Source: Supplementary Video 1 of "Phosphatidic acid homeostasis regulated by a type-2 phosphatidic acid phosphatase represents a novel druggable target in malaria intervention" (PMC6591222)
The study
The authors characterise PfPAP2, a predicted phosphatidic acid phosphatase of Plasmodium falciparum, and use the inhibitor propranolol to test what it does in blood-stage parasites, including how merozoites leave the host red cell (egress).

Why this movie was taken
It is an untreated control for films of propranolol-treated parasites. Purified schizonts (late, multinucleate blood-stage parasites) of strain 3D7, grown in human red blood cells, were placed in coverslip-bottom dishes and filmed live on a Nikon A1R confocal microscope with a temperature-controlled stage and a 100x, 1.4 NA lens. The view is a single, very small greyscale transmitted-light (DIC) panel with no visible label. Some films in this set had Alexa 488 phalloidin in the medium to report host membrane permeabilization; no fluorescence is visible in the two frames checked, and it is unsure whether the dye was present here. Frame interval, duration and scale are not given.

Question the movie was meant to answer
Without the inhibitor, does the infected red cell change during filming, and if so when and how?

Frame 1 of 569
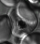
A late-stage *Plasmodium falciparum* schizont appears to sit in the middle of this group of red cells, identified by the compact, very dark body at its centre. That body is most likely haemozoin, the crystallised haem left from digested haemoglobin and gathered in the parasite's residual body. In a mature schizont, daughter merozoites pack around this pigment inside a parasitophorous vacuole, which is itself enclosed by the red cell membrane. From other work, egress begins when the parasite kinase PKG triggers calcium signals and the release of proteases such as SUB1. The vacuole then rounds up and breaks, the host membrane becomes leaky as its skeleton is cut, and it ruptures to scatter merozoites [PMC11731718]. Reports differ on whether the vacuole also swells [PMC5500368]. Phosphatidic acid at the merozoite's plasma membrane helps micronemes secrete [PMC6084407], which is why the authors ask whether blocking its phosphatase with propranolol disturbs egress; this untreated cell provides the baseline.

For now the host cell seems unruptured: the pigment is still clustered, a continuous curved edge runs around one side, and no free merozoites are evident. Neighbouring cells press closely against it, so part of its outline, including the large smooth lobe beside the pigment, could belong to an overlapping cell. Individual merozoites cannot be resolved, so how close it is to egress remains open.

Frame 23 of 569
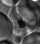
The schizont is still holding together: its haemozoin remains one compact mass in nearly the same place, and no merozoites have scattered. If the vacuole and host membrane had burst, the daughters would be thrown outward and the pigment would probably be left exposed or displaced, so rupture has not begun here.

The parasite around the pigment now looks more granular, especially on the side away from the smooth lobe, and a small curved profile lies against the pigment. These could be merozoites packed around the residual body, which would fit a mature schizont, but none has a complete outline. The texture emerges gradually, while the edges of neighbouring cells also shift and sharpen. A slow change of focal plane, or cells settling against one another, therefore explains much of it, and I would not read it as vacuole swelling. The pigment's outline varies from frame to frame without a lasting trend.

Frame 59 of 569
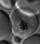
The host cell is still intact, and a neighbouring red cell is apparently sliding off it. The smooth lobe that earlier notes left uncertain now looks like an overlap: the neighbour's edge withdraws steadily from beside the pigment, leaving only a thin lens over the host's rim. The uncovered host has a rounder outline. It may be truly rounding, as infected cells do before egress in other work, or simply relaxing as the neighbour's pressure eases, and I can't separate the two.

The haemozoin changes from a nearly smooth mass to a ragged cluster with gaps, clearest in the later part of this interval, and shifts slightly away from the retreating neighbour. Its crystals probably remain confined in the residual body; sharper focus or small rearrangements could expose the gaps. Fine texture now surrounds it, consistent with packed merozoites, though none is resolved. A bright particle briefly crosses the cell's edge and disappears, but with the outline unbroken it is not evidence of merozoite release.

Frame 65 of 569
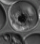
The whole group of cells is abruptly displaced, and the schizont's host springs into a nearly perfect circle without rupturing. Up to frame 63 its haemozoin stays clustered and the neighbouring red cell still overlaps its rim. One frame later the host and its neighbours hold new positions, the pigment has moved by about a quarter of the host's width, and the overlapping cell is gone. This is probably the same schizont: the haemozoin is similar in size, a thin dark line still leads from it toward the upper flank, and red cells still lie on the same sides. Egress in one cell would not move the whole group, so a jolt or flow in the dish, or a gap in the recording, is the likelier cause. A cut to another cell remains possible but is less likely.

The new outline fits elastic recovery, in which a red cell membrane freed from its neighbours' pressure relaxes to a circle. The host is about as wide as before, so I see no swelling, and roundness alone is not a sign of egress here.

Uneven, refractile material on several sides of the pigment could be packed merozoites, though none is resolved. Bright patches beside the pigment and near the rim shift between the first two frames after the jump, perhaps from internal movement or focus.

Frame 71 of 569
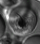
The schizont is sliding back toward its former place as the crowd closes in again, and its host is creased but not ruptured. A cell or refractile body arrives beside its upper flank, mostly within the first two frame steps. The host and its haemozoin then slide slowly away from it and cover more than half of the distance by which they had been displaced. The cells below are rearranging too: the dark, crenated body beneath the host drops away and the smooth red cell at its lower right shifts and regains a clean edge. The host's once-round membrane now bends inward at the upper contact and flattens along the lower left side.

The haemozoin travels with the host and stays clustered, so the residual body is probably still held inside. A bright band beside the contact and a thin dark line reaching the pigment sharpen together. A fainter line ran to the pigment before the group was displaced, so the new contact is unlikely to be its only cause. It could be a fold in the host membrane, a border of the parasite or the edge of an overlapping cell; DIC cannot separate these.

In other work, the vacuole rounds up before egress. This cell instead becomes more angular as its neighbours return, and no merozoites disperse from it, so I read outside pressure rather than the start of egress. Packed merozoites remain unresolved.

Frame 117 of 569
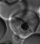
The schizont remains intact and has settled back where it lay before the group was displaced, with a neighbouring red cell wedged against its upper flank. Its haemozoin returns to its former position by about frame 74. A small, roughly merozoite-sized rounded profile again lies just outside the lower rim, as it did at the start, and the smooth red cell at the lower right is back too. I therefore read this as the same schizont throughout, and the profile as a separate body rather than a released merozoite.

What I earlier called a refractile body is better read as the wedged neighbour's edge. It broadens into a smooth lobe early, then spreads abruptly sideways near the end, while its contact with the host stays put. Crowding explains this; the host enlarges little and its lower end moulds between the cells below.

The haemozoin stays clustered but looks more ragged, and fine lines now radiate from it through the lower half, probably borders between packed merozoites, though sharper focus contributes. The dark line persists and a fainter one reaches the opposite rim, separating this textured region from a smoother cap. A very faint fluorescence, probably Alexa 488 phalloidin in the medium, fills the gaps between cells and is absent from the parasite-bearing region. It extends over the cap without concentrating there, so the cap may lie partly above or below the plane being read; host cytosol or an overlapping cell remain possible.

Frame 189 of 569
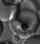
The schizont is still intact, and the first hint of change inside it comes late. The haemozoin stays clustered and in place, but the fine lines around it give way in the last third to coarse bright patches, strongest on the side away from the smooth cap. Merozoites shifting or loosening around the residual body could do this, as could a change of focus; no merozoite is resolved, so I don't call it vacuole swelling or breakdown.

Outside, the wedged neighbour's lobe draws back, reversing the sideways spread I noted before, and its contact with the host lengthens. Another red cell sweeps its edge across the cap midway and then moves off, leaving the cap's round outline unchanged. The cap therefore isn't that passing cell, and its margin runs smoothly into the host's flank. The faint fluorescence of the medium still covers the cap at about two-thirds of its level outside, and it persists where the passing cell lies. Both structures therefore probably lie partly outside the plane in which the dye is read, and host cytosol in the cap is possible but not shown. The dark line, now meeting the notch beside the neighbour, could be a deep membrane fold, though a stationary overlapping cell remains possible. The rounded profile below stays put, so nothing suggests release.

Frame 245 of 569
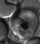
The schizont is still intact, and its host cell looks rounder because the crowd is loosening above and below it. The wedged neighbour draws back slightly along the flank, so the notch it pressed into the host opens out. Around the middle of the interval the red cell behind the cap moves off, and at about the same time the red cell at the lower right slides away and the host's lower end drops into the freed space. The host becomes roughly a tenth taller but no wider, so elastic recovery of its membrane explains the shape better than pre-egress swelling. The cap and its smooth margin remain after the passing cell has gone.

The coarse bright patches I called a first hint of internal change strengthen briefly, then give way to finer texture, so they were probably a focus effect rather than merozoites loosening. The haemozoin now looks rounder but remains one cluster, probably still in the residual body. Faint curved borders beside it, toward the lower rim, could be packed merozoites, though none is fully outlined. The small rounded profile outside the rim looks more ring-like but has not moved away, so I see no release.

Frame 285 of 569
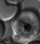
The schizont is still intact, but it shifts away from the red cell on its left flank, opening a wider gap between them. The two cells separate in opposite directions and the upper neighbour follows the host downward, so this is crowd rearrangement more than shared drift. The host stays about the same size, giving no sign of pre-egress swelling.

The clearest internal change comes in the last step. The dark line running to the haemozoin, sharp for most of the interval, fades into a broader shadow. A deep membrane fold opening as the host moves could do this, but so could a focus change. The pigment, still one ragged cluster, now lies within a darker rounded zone bordered by brighter material, with a curved edge just inside the host's lower left rim. That edge may be the parasite or vacuole boundary, though whether it has newly separated from the host membrane is unclear.

The small profile below stays nearly in place while the host moves, so it is probably not part of the schizont. No merozoites disperse.

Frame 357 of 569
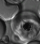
The schizont is still intact, but its contents may be drawing into a compartment set off from the host rim. The bright band in the cap keeps its distance from the host's edge until about frame 347. It then shifts toward the haemozoin within a few frames and sharpens into an arc close to the pigment. A smooth zone lies outside it, and a similar one appears along the left flank. The arc could be the parasite or vacuole edge, with host cytosol outside it. An overlapping cell's edge could look the same. So sudden a shift after a long stable stretch suits a focus change or the parasite turning better than slow drawing-in. The host enlarges little, so I don't infer vacuole swelling.

The dark line I reported fading returns briefly as a thin curve to the pigment, so its loss did not mark a fold opening for good. The haemozoin remains one cluster and looks rounder. The host's lower left edge now passes above the small profile, supporting a separate body outside the cell. No merozoites disperse.

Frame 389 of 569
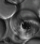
The schizont remains intact, and its textured contents now sit farther from the host's left flank, extending the separation I noted in the cap. Bright material that lay close to the lower left rim shifts gradually toward the haemozoin and ends as a tight border along the pigment's near side. A broad, smoother zone opens behind it. This zone is probably host cytosol, with the merozoite mass occupying the opposite, lower part of the cell. The parasite may be turning or moving inside its host, but a focus change could also shift these contrasts.

The host and pigment drift together, while the red cell below presses closer and the upper neighbour draws back. The host scarcely enlarges, so I see no vacuole swelling. Fine markings just inside the lower left rim become clearer late in the interval, too small and indistinct to identify as merozoites or membrane breakdown. The haemozoin stays in one ragged cluster, and no merozoites escape.

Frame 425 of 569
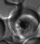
The schizont's inner compartment now looks rounder and larger inside an unruptured host, the first change that could fit vacuole rounding before egress. The bright arc beside the haemozoin breaks up and shrinks toward the host's flank midway, returns, then in the last step moves outward into the cap. There it joins beaded bright material on the opposite side to outline a nearly circular body around the pigment. The cap narrows to a crescent while the host's outline changes much less, so the compartment may be filling space held by host cytosol.

In other work, the vacuole rounds up minutes before rupture, in recent accounts without swelling [PMC11731718]. Because this arc has just come and gone, a focus change or the parasite turning could also explain it, and the contents' earlier drawing-in was not a lasting trend. Fine curved lines beside the pigment could be borders between merozoites. The haemozoin remains clustered, and no merozoites escape. If the round outline persists, the vacuole reading strengthens.

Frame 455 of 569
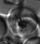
The schizont remains intact, but its inner compartment loses the rounded outline, weakening my suggestion of vacuole rounding before egress. The round border persists through most of the interval. In the last two steps its upper arc then lowers and flattens toward the haemozoin, leaving a taller smooth cap. The parasite turning inside its host, or a change of focus, explains this reversal better than steady vacuole rounding.

The host membrane may instead be rounding. Late on, a faint curved edge links the left flank to the cap across the shadow of the upper notch, as if the indentation were filling out. An overlapping neighbour's edge could look the same. The red cell on the left closes the gap and presses along the host, so crowding still shapes the cell.

The dark line returns as a strong curve from the notch to the pigment, perhaps a persistent fold. Fine streaks appear in the left zone, but merozoites remain unresolved. The haemozoin stays clustered and nothing escapes.

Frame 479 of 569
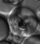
The schizont remains unruptured, but its inner border is breaking down optically while the host membrane rounds, a pairing that could fit late pre-egress change. The arc above the haemozoin first rises into the cap and strengthens, then drops and blurs around the middle of the interval, and in the last step dissolves into a diffuse patch. In other work, the vacuole membrane breaks before the host membrane, letting merozoites spread through the cell. Here the arc has come and gone before, so the parasite turning or a focus change could equally explain it.

The upper flank now runs almost continuously into the cap, which supports my earlier suggestion that the notch was filling out. The host widens little, so this is more a change of shape than swelling. Coarse patches lie on both sides of the pigment, perhaps merozoites, though none is resolved. The haemozoin lengthens toward the old notch but stays in one cluster. The ring-like body below remains outside a closed rim, and nothing escapes.

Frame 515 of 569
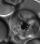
The schizont is still unruptured, and its host cell is now nearly round, but it has not swollen. Most of this happens in the last two steps. The upper neighbour's flat contact peels away and curves back on itself, while the host shifts downward and its lower side bulges between the cells below. The host's width and height barely change. The whole field dims briefly just before this shift, as it did when the group was displaced earlier, so a disturbance of the dish or microscope may have loosened the crowd. Rounding also fits pre-egress behaviour known from other work, but release from the neighbour's pressure is the simpler reading.

Inside, bright material gathers midway into a band beside the haemozoin, bounding a smoother region against the flank, then splits into separate patches. Merozoites or the parasite's edge shifting could do this, as could focus, so I don't read it as vacuole breakdown. The dark line to the pigment outlasts the notch's filling, which weakens the idea that it is simply a fold pressed in there.

The lower right rim fades at the end, without an evident gap. The haemozoin stays clustered, and no merozoites escape.

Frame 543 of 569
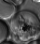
The schizont is still unruptured, but its host cell is dented by the red cell below and to its right. The lower right rim that I reported fading is briefly traceable again as a continuous curve, so that fading wasn't a breach. A bright arc then crosses this flank, and within the next step the neighbour's edge lies diagonally against it, flattening a side that had been round. The host later shifts downward and its lower end bulges again as the contact eases, while the upper dome keeps its curve. A deformable membrane under crowding explains this better than swelling.

Inside, the haemozoin becomes more branched and extends toward the dented flank, and granular texture spreads through the left side and below the pigment. Merozoites loosening around the residual body could do this, but compression or a change of focus could too, and none is resolved. The line to the pigment persists, again independent of the old notch. No merozoites escape.

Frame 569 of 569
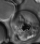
The schizont ends the movie unruptured: its upper dome stays closed, the haemozoin remains one cluster, and no merozoites escape. The host membrane is still relaxing as the crowd loosens. The red cell below and to its right draws down and away early, and the left neighbour also moves back mostly in the first several frames, then shifts back and forth, leaving a wider gap beside the host's now clearly traced left rim. The host barely enlarges.

A bright diagonal band persists along the lower right after that neighbour has moved off, with a smooth zone and a faint curved edge outside it. The flat side I described as a dent may therefore be partly the parasite's or vacuole's border, with host cytosol beyond it, though an overlapping cell could look similar. The haemozoin's branches draw in at the last step, probably a focus effect, which weakens my suggestion of loosening merozoites.

The medium's faint fluorescence, weaker by now, still stops at the parasite-bearing region and does not gather at the host rim, where phalloidin would bind if the membrane were leaky [PMC5500368]. Without inhibitor, this host cell changed shape, mainly under its neighbours' pressure, but neither permeabilization nor egress was detected while it was filmed. With no time scale, later rupture remains possible.

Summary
A *Plasmodium falciparum* schizont packs daughter merozoites around a haemozoin-bearing residual body, inside a vacuole and the red cell membrane. In other work, egress follows PKG signalling and protease release: the vacuole rounds and breaks, then the host membrane becomes leaky and ruptures. This movie shows none of those molecules directly and resolves no merozoites.

The movie very probably follows one schizont. Between frames 63 and 64 the whole group is abruptly displaced, by a disturbance or a recording gap. The host springs from an angular outline to a circle, then is creased again by 71 and settles by about 74 in its old place, above the same small outside body. It becomes rounder by 245–285 as neighbours loosen, is reshaped by 455, and is nearly round at 515 and 569. This reversibility suggests a deformable membrane under changing pressure. Inside, a bright border shifts toward the haemozoin within a few frames near 350, outlines a rounder compartment (425), then flattens (455) and blurs (479). Parasite movement or focus could explain this as well as vacuole change. The haemozoin stays clustered throughout, and no merozoites escape.

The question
The movie answers partly. Without inhibitor, the infected red cell does change: it rounds suddenly when freed from neighbours (64), is creased (71), rounds (285), is reshaped (455), and ends with a smooth dome (569), without clear enlargement. Its contents also change appearance, most notably at 350–479. Neighbours' pressure explains much of the shape change, and brief dimming of the field accompanies the shifts near 63–66 and 510–515, so pre-egress rounding is unproven. I saw no rupture or merozoite release through frame 569. A very faint signal, probably phalloidin in the medium, stays out of the parasite-bearing region and never gathers at the host rim. In the propranolol-treated film, by contrast, a strong signal builds on the parasite cluster after the cell opens near frames 132–134. This cell therefore shows no sign of permeabilization, though so weak a signal, whose dye is not confirmed, makes the test limited. Without a time scale, no change has a real time, and egress after filming remains possible.

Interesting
A dark line repeatedly joins the haemozoin to the host's upper flank (58, 71, 455, 569). It is present before neighbours press the notch and outlasts it. It could be a membrane fold, a boundary between parasite and host cytosol, or an overlapping edge. Confidence that it recurs is high; its identity is unknown. Three-dimensional imaging with separate host and vacuole membrane markers would test this.

The smooth cap beside the parasite carries faint medium-like fluorescence, about two-thirds of the level outside for much of the movie and less at the end. It may be a part of the cell lying above or below the plane being read, or an overlapping structure. A leaky host is less likely, because phalloidin should then bind and concentrate at the rim. Confidence that the signal covers the cap is moderate. Z-stacks with brighter dye would test it.

The inner border expands and retreats (425–479) while the host size barely changes. The parasite may turn or change shape within its host before egress. Confidence is low, because focus could mimic it. Timed z-stacks with a vacuole membrane reporter, in isolated schizonts free of neighbour pressure, would separate these.

